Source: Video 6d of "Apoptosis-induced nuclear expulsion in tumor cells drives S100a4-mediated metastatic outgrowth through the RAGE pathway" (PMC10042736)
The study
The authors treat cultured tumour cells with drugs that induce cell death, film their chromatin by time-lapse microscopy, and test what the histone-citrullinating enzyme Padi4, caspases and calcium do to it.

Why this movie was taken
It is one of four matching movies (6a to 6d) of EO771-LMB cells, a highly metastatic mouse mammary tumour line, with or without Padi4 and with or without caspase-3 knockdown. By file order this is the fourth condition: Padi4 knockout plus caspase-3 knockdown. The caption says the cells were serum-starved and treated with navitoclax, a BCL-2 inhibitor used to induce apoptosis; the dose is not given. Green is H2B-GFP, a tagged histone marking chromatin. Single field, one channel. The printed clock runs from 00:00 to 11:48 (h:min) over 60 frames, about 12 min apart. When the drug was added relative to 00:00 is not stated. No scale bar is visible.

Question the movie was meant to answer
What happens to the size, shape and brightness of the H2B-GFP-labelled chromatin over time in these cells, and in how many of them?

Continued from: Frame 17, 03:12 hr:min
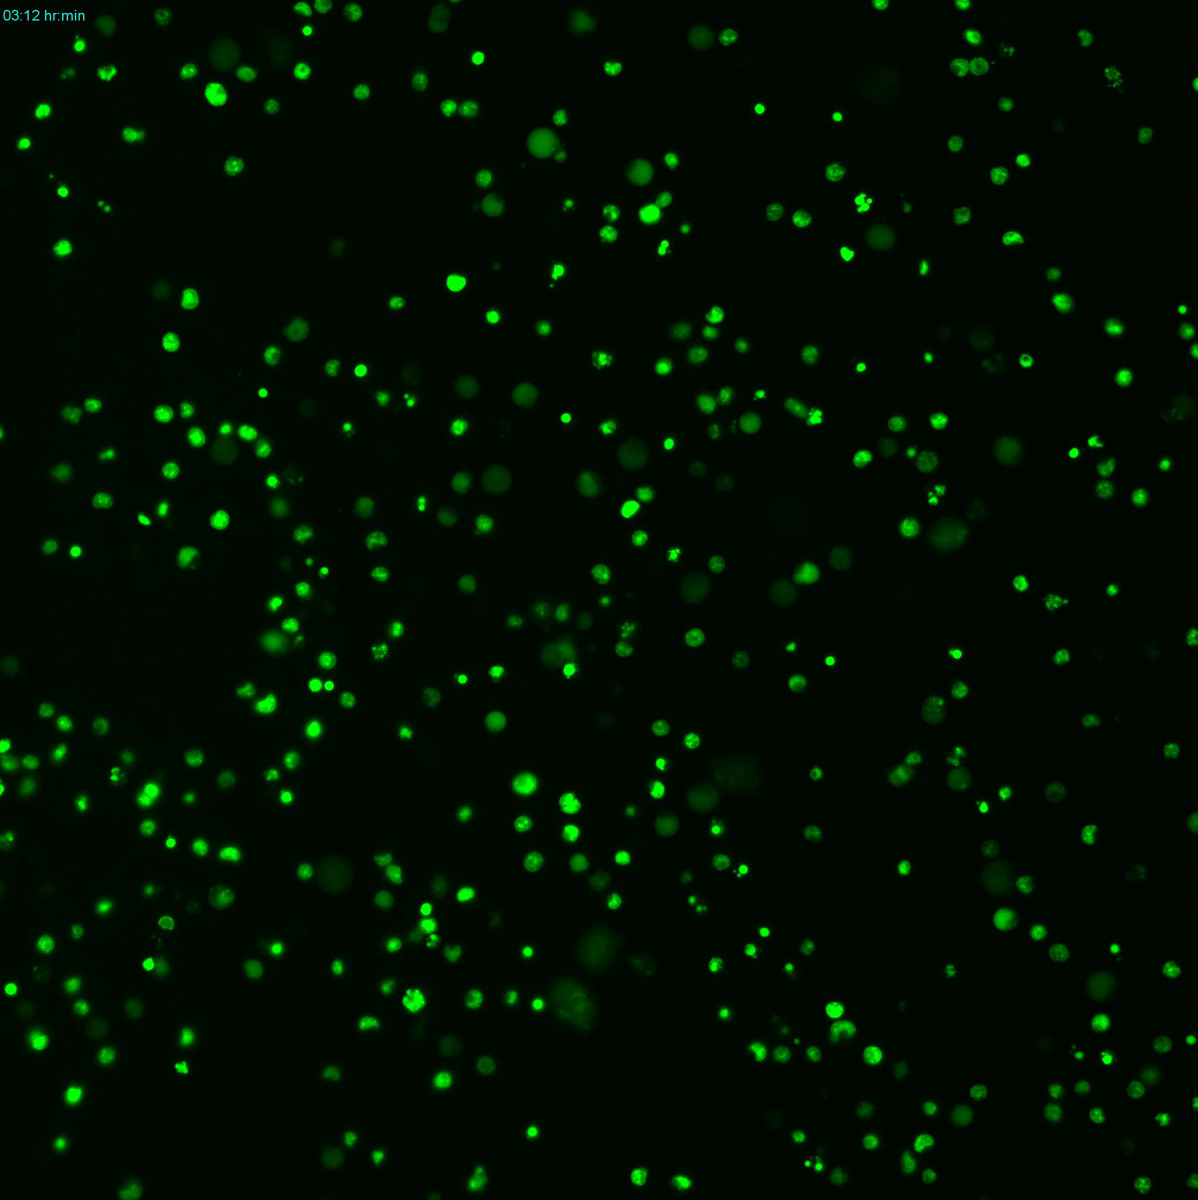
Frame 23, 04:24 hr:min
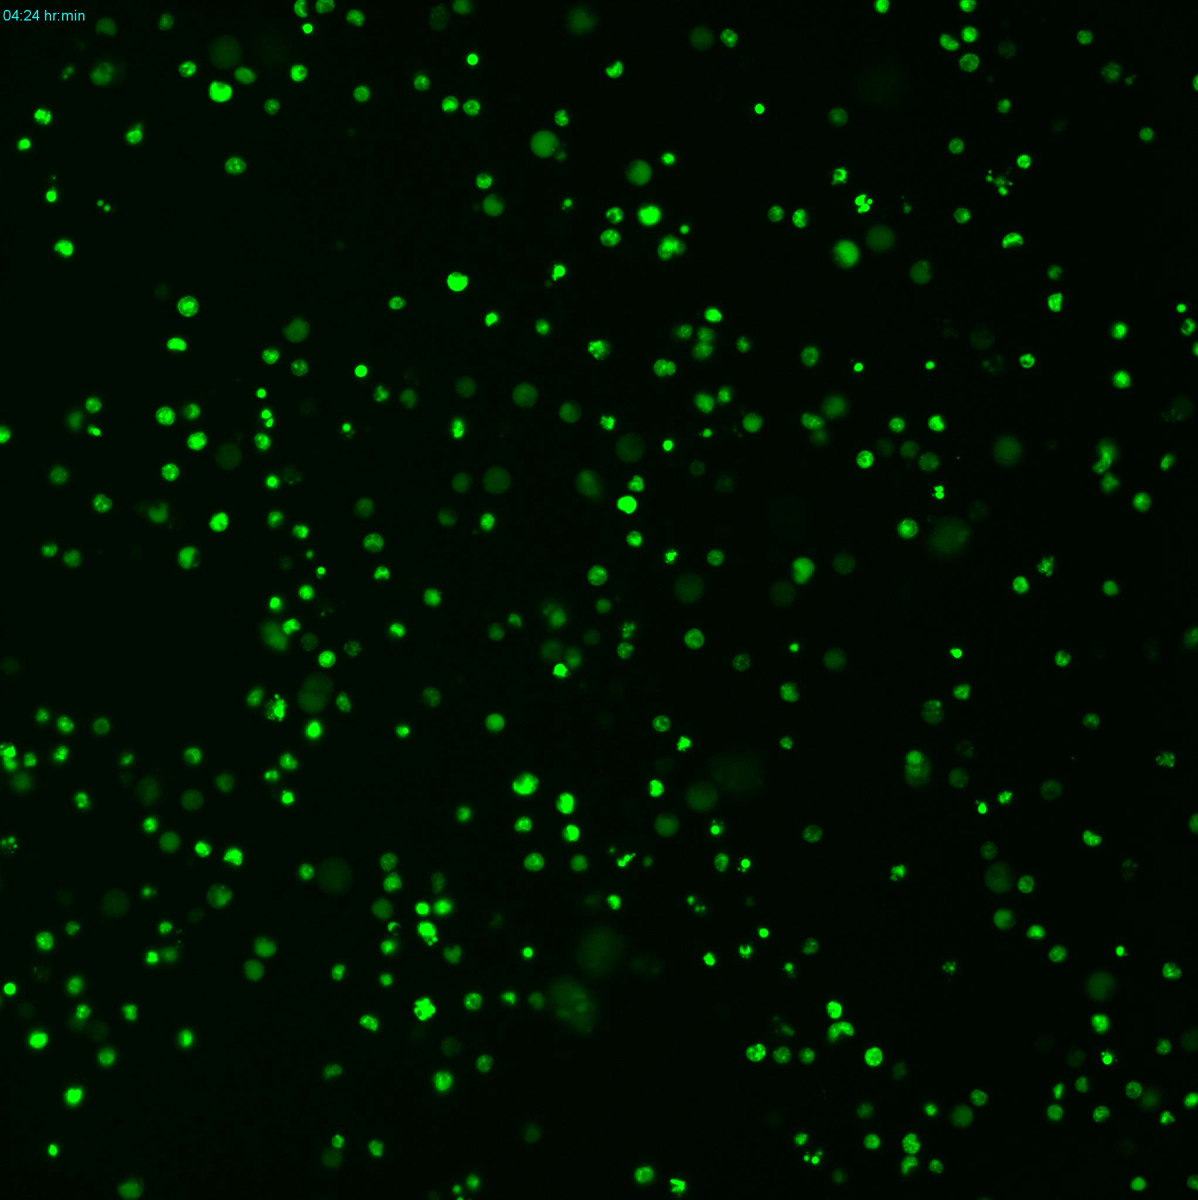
Compact chromatin now looks like a waiting stage of variable length that ends in rapid swelling. The adjacent pair of balls, condensed since 02:00, stayed tight until 03:48, then became two overlapping dim discs by 04:00, so their swelling was delayed, not absent. Both swelled within the same 12 min, so they probably shared a trigger or even a cell, though coincidence is possible. Several other balls across the field have likewise been replaced in place by discs, while some remain compact. The wait probably reflects when each cell's membrane fails.

In the lower left, a bright clump still compact at 03:36 was a large, bright disc by 03:48, dimmer by 04:00 and faint by 04:24. That order, expansion first and fading over tens of minutes, fits histone or chromatin leaking from a ruptured cell, although focus drift could contribute.

New cells are still entering: a whole nucleus in the upper right has become scattered beads. Most nuclei remain intact.

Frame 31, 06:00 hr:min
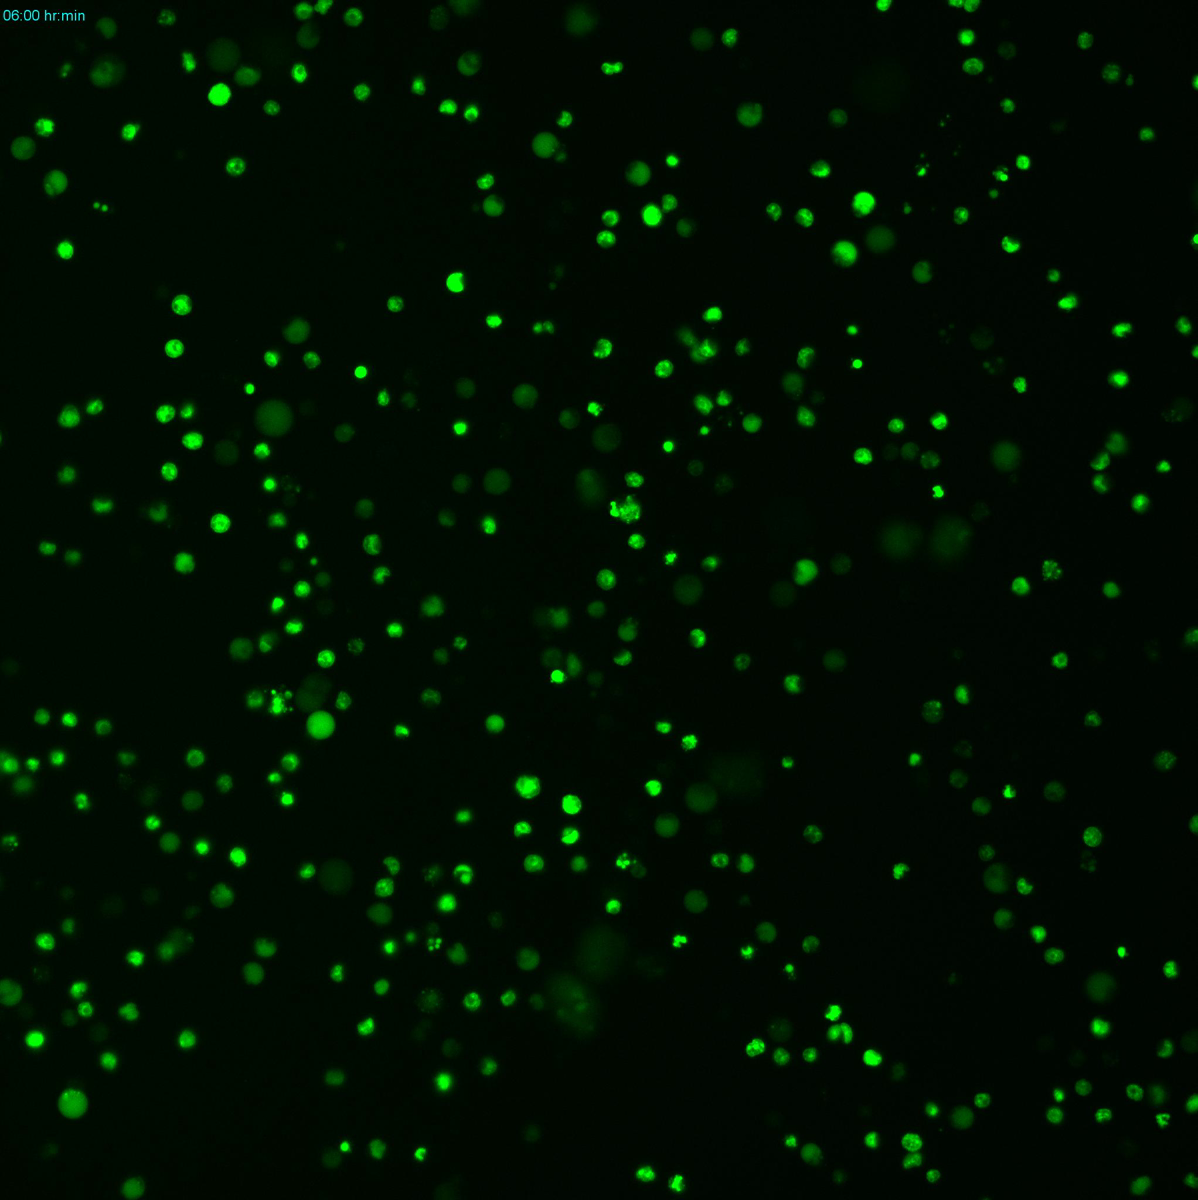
Swelling remains the main late step, and the compact wait before it can last more than an hour. In the left-centre group, one cell's chromatin stayed a tight bright mass from 04:24 to 05:24, then became a large disc by 05:48. Balls near the left edge, upper centre and lower left have also become discs, while several others remain compact. The abruptness after a long wait fits failure of a barrier, probably the plasma membrane, rather than slow enzymatic loosening.

Many discs present at 04:24 keep their size and brightness at 06:00. Their labelled histone is therefore largely retained, so the fading noted earlier is not a universal consequence of swelling.

Entry continues: near the centre, a bright nucleus that was whole at 05:00 was in clumps by 05:48 and more widely spread by 06:00. Another cell's beads, in the left-centre group, have stayed separate since 05:00, so beads can wait too. Many nuclei remain intact.

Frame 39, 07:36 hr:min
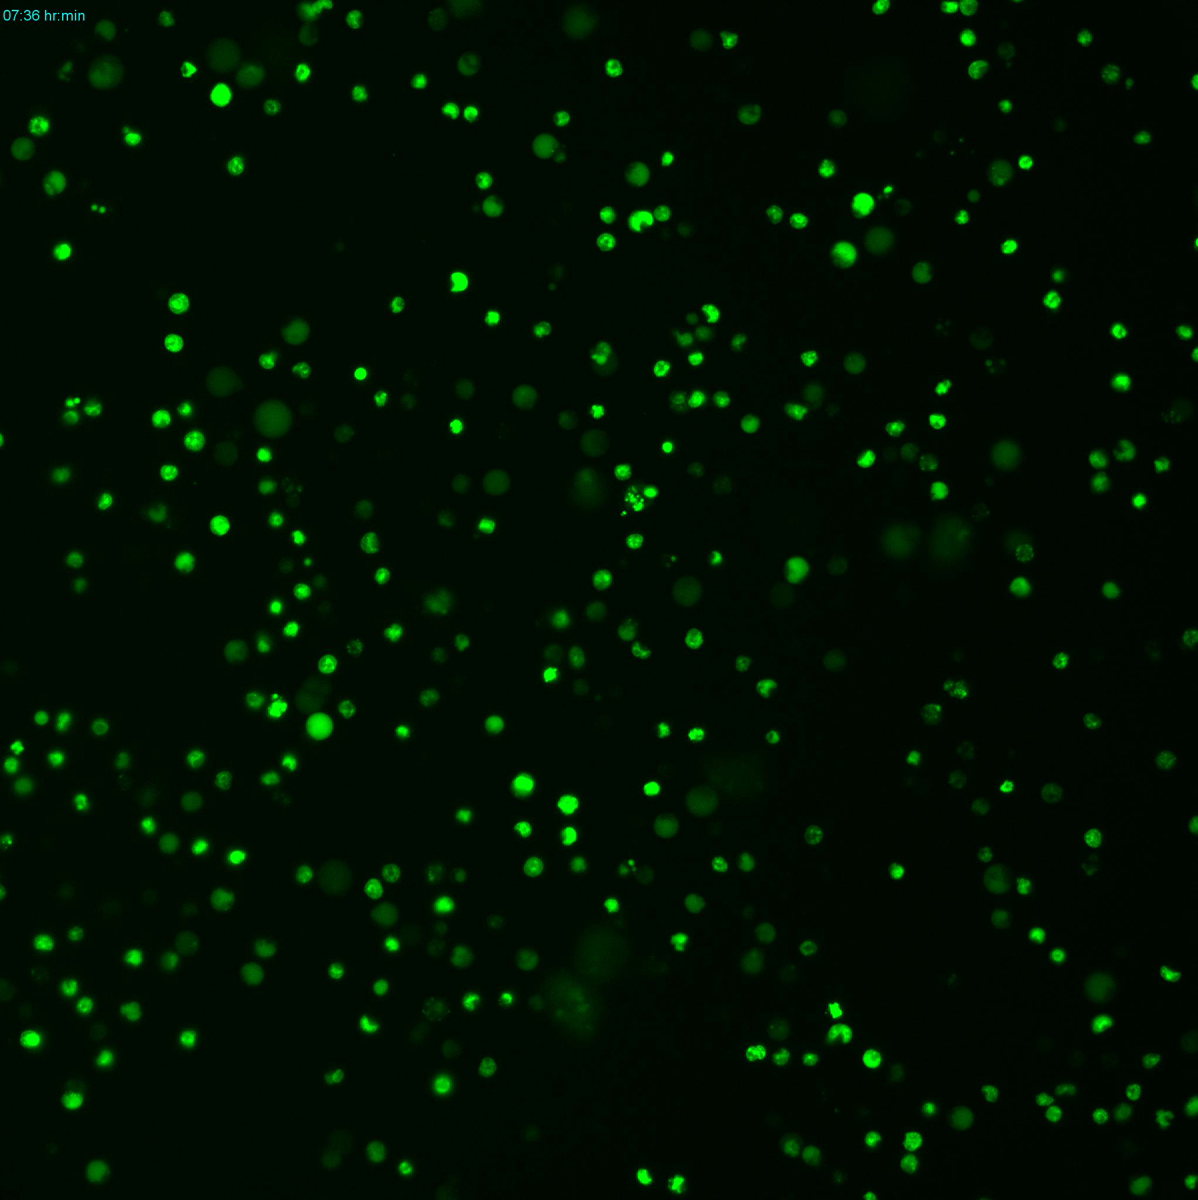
Waiting cells keep converting one by one, and the switch remains abrupt whether their chromatin is a ball or in fragments. Right of centre, a ball that had been tight since about 03:00 was unchanged at 07:00, then by 07:12 a smooth, dim disc of more than four times its area. In the upper right, the cell that broke into beads at 03:24 was still in bright fragments at 07:24 and one grainy disc by 07:36, so beads can wait about four hours. Their histone has spread through a shared space, probably one cell body, but mixing looks incomplete. Near the centre, by contrast, a cell's beads have stayed separate throughout.

A speckled nucleus farther right may show a different release: at 06:12 it dimmed to a ring, and in that same frame a diffuse body appeared beside it. The coincidence suggests that histone leaked out of a nucleus whose rim persisted, though a neighbour arriving at that moment is possible.

In the upper centre, a uniformly bright nucleus showed a deep notch at 06:24, looked whole at 06:48 and was notched again by 07:00, so the notch may have turned out of view. Many nuclei still look unfragmented, and many older discs persist.

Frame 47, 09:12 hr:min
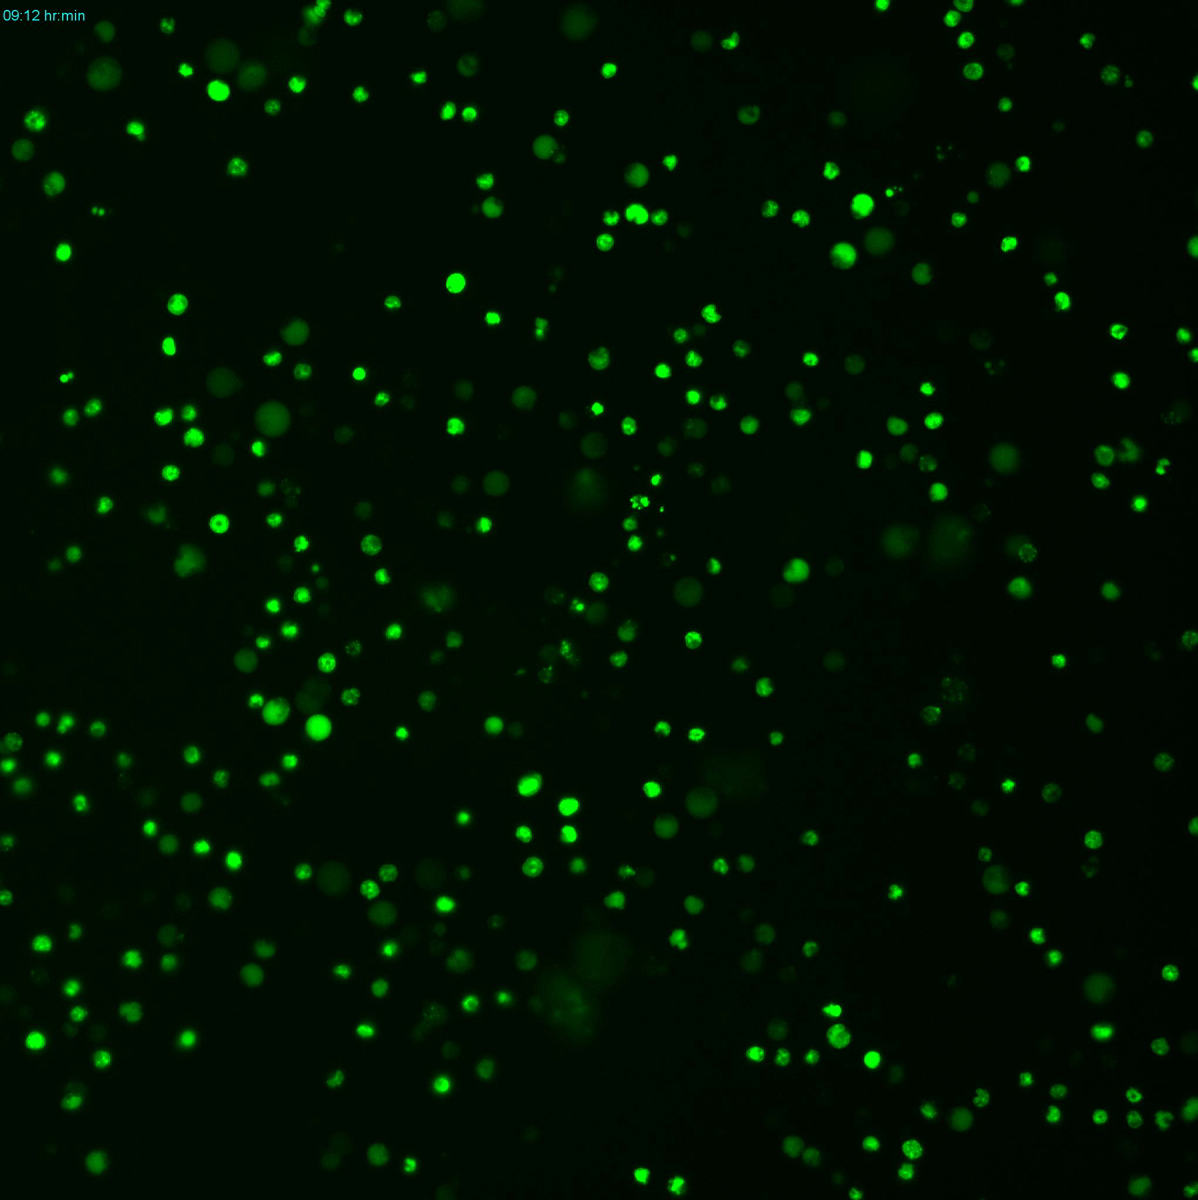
Compact chromatin is still giving way abruptly, but cells now differ in how much labelled histone they retain. In the left-centre group, a cluster of bright fragments became one broad, grainy disc by 08:00 and was still bright at 09:12, so that cell kept most of its histone. A nearby ball became a dimmer, irregular body over the same period. Left of centre, by contrast, a mass that had stayed compact since about 02:00 lost at least three quarters of its signal between 09:00 and 09:12, leaving a speckled remnant no larger than before and a few specks beside it. After a seven-hour wait it probably ruptured and lost its histone almost at once, although rapid movement out of focus is possible.

Earlier stages continue. Two smooth nuclei near that mass broke into small clumps. A bright nucleus on the left shows a dark hole at 09:12, and the upper-centre nucleus still shows a notch, shallower at 09:12 than at 08:24. A few of the central beads moved away while the rest stayed clustered and unmixed, so fragmentation need not lead promptly to swelling. Many nuclei remain unfragmented and many discs persist, so these fates still unfold asynchronously.

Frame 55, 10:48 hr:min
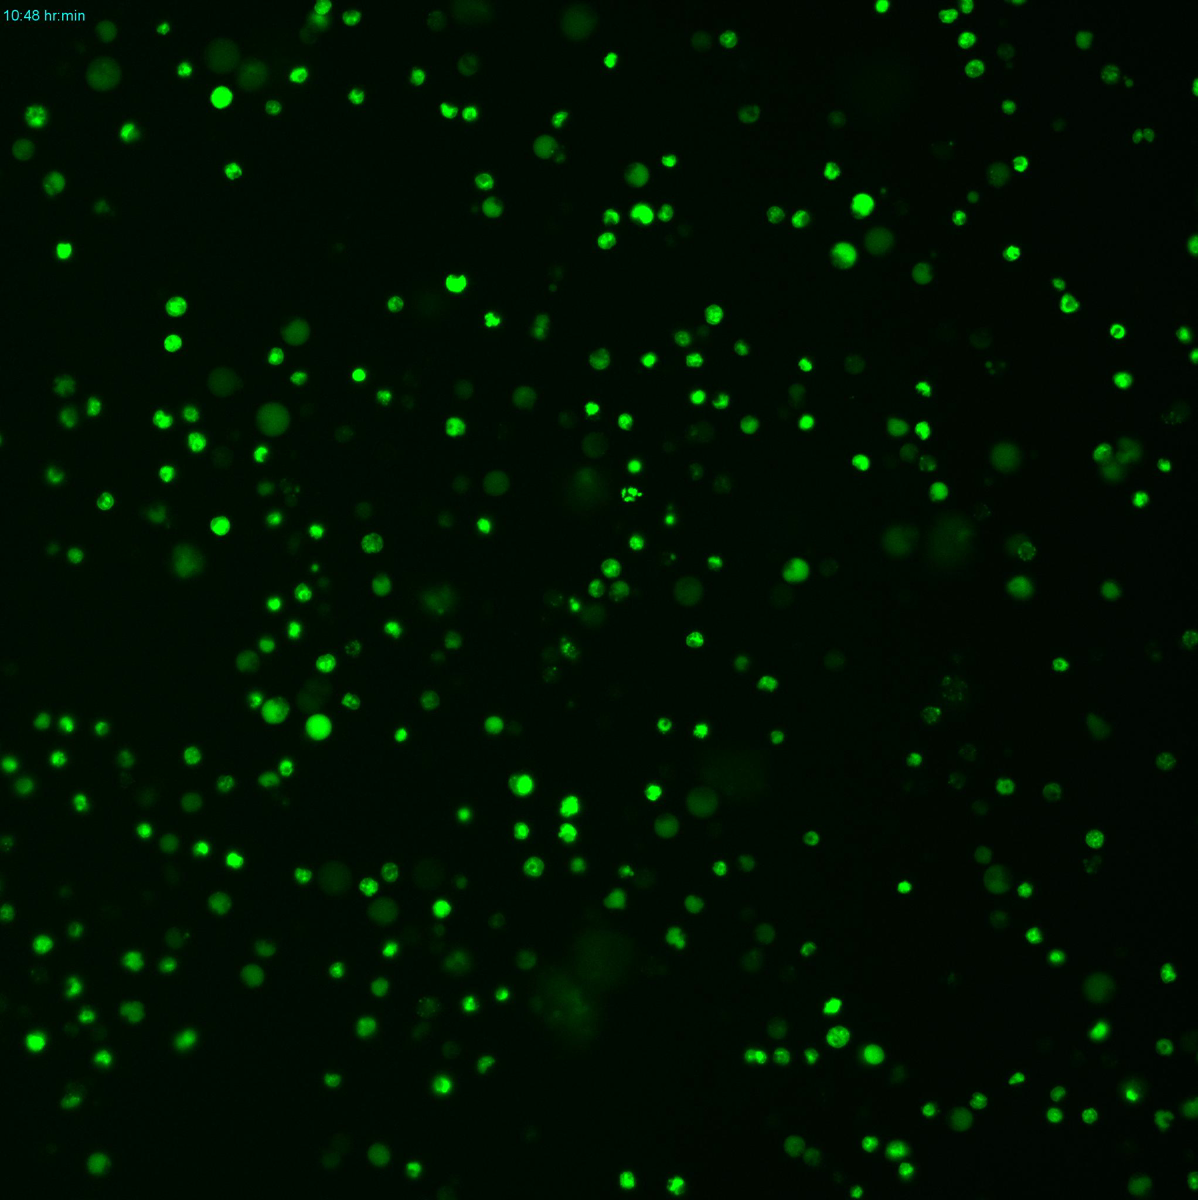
Swelling continues at a slower pace, and fragmented cells are prominent among those converting. Near the upper-left edge, one cell's small beads became a faint diffuse body by about 10:24, and another's two compact pieces became a larger, speckled one by 10:36. Left of centre, a compact, notched nucleus became roughly twice as large, smoother and half as bright by 10:36. The central beads still remain distinct and have drawn into a tighter cluster.

Several nuclei alternate between shapes. The upper-centre nucleus is more deeply notched at 09:36 and again at 10:12 and 10:48. The left-hand nucleus with a dark hole looks filled by 10:00. Near the right edge, one of three neighbouring cells passes from a ring to a crescent, and another dims and blurs at about 10:36. A cup of condensed chromatin, or a deeply indented nucleus, turning in a loosely attached cell would alternate between these views, although real rearrangement remains possible. Repeated reversal argues against one-way progress through death.

In the upper right, a nucleus that was already two-lobed is now cleft into two adjoining pieces. Many nuclei still look unfragmented and many older discs persist, so conversion remains incomplete.

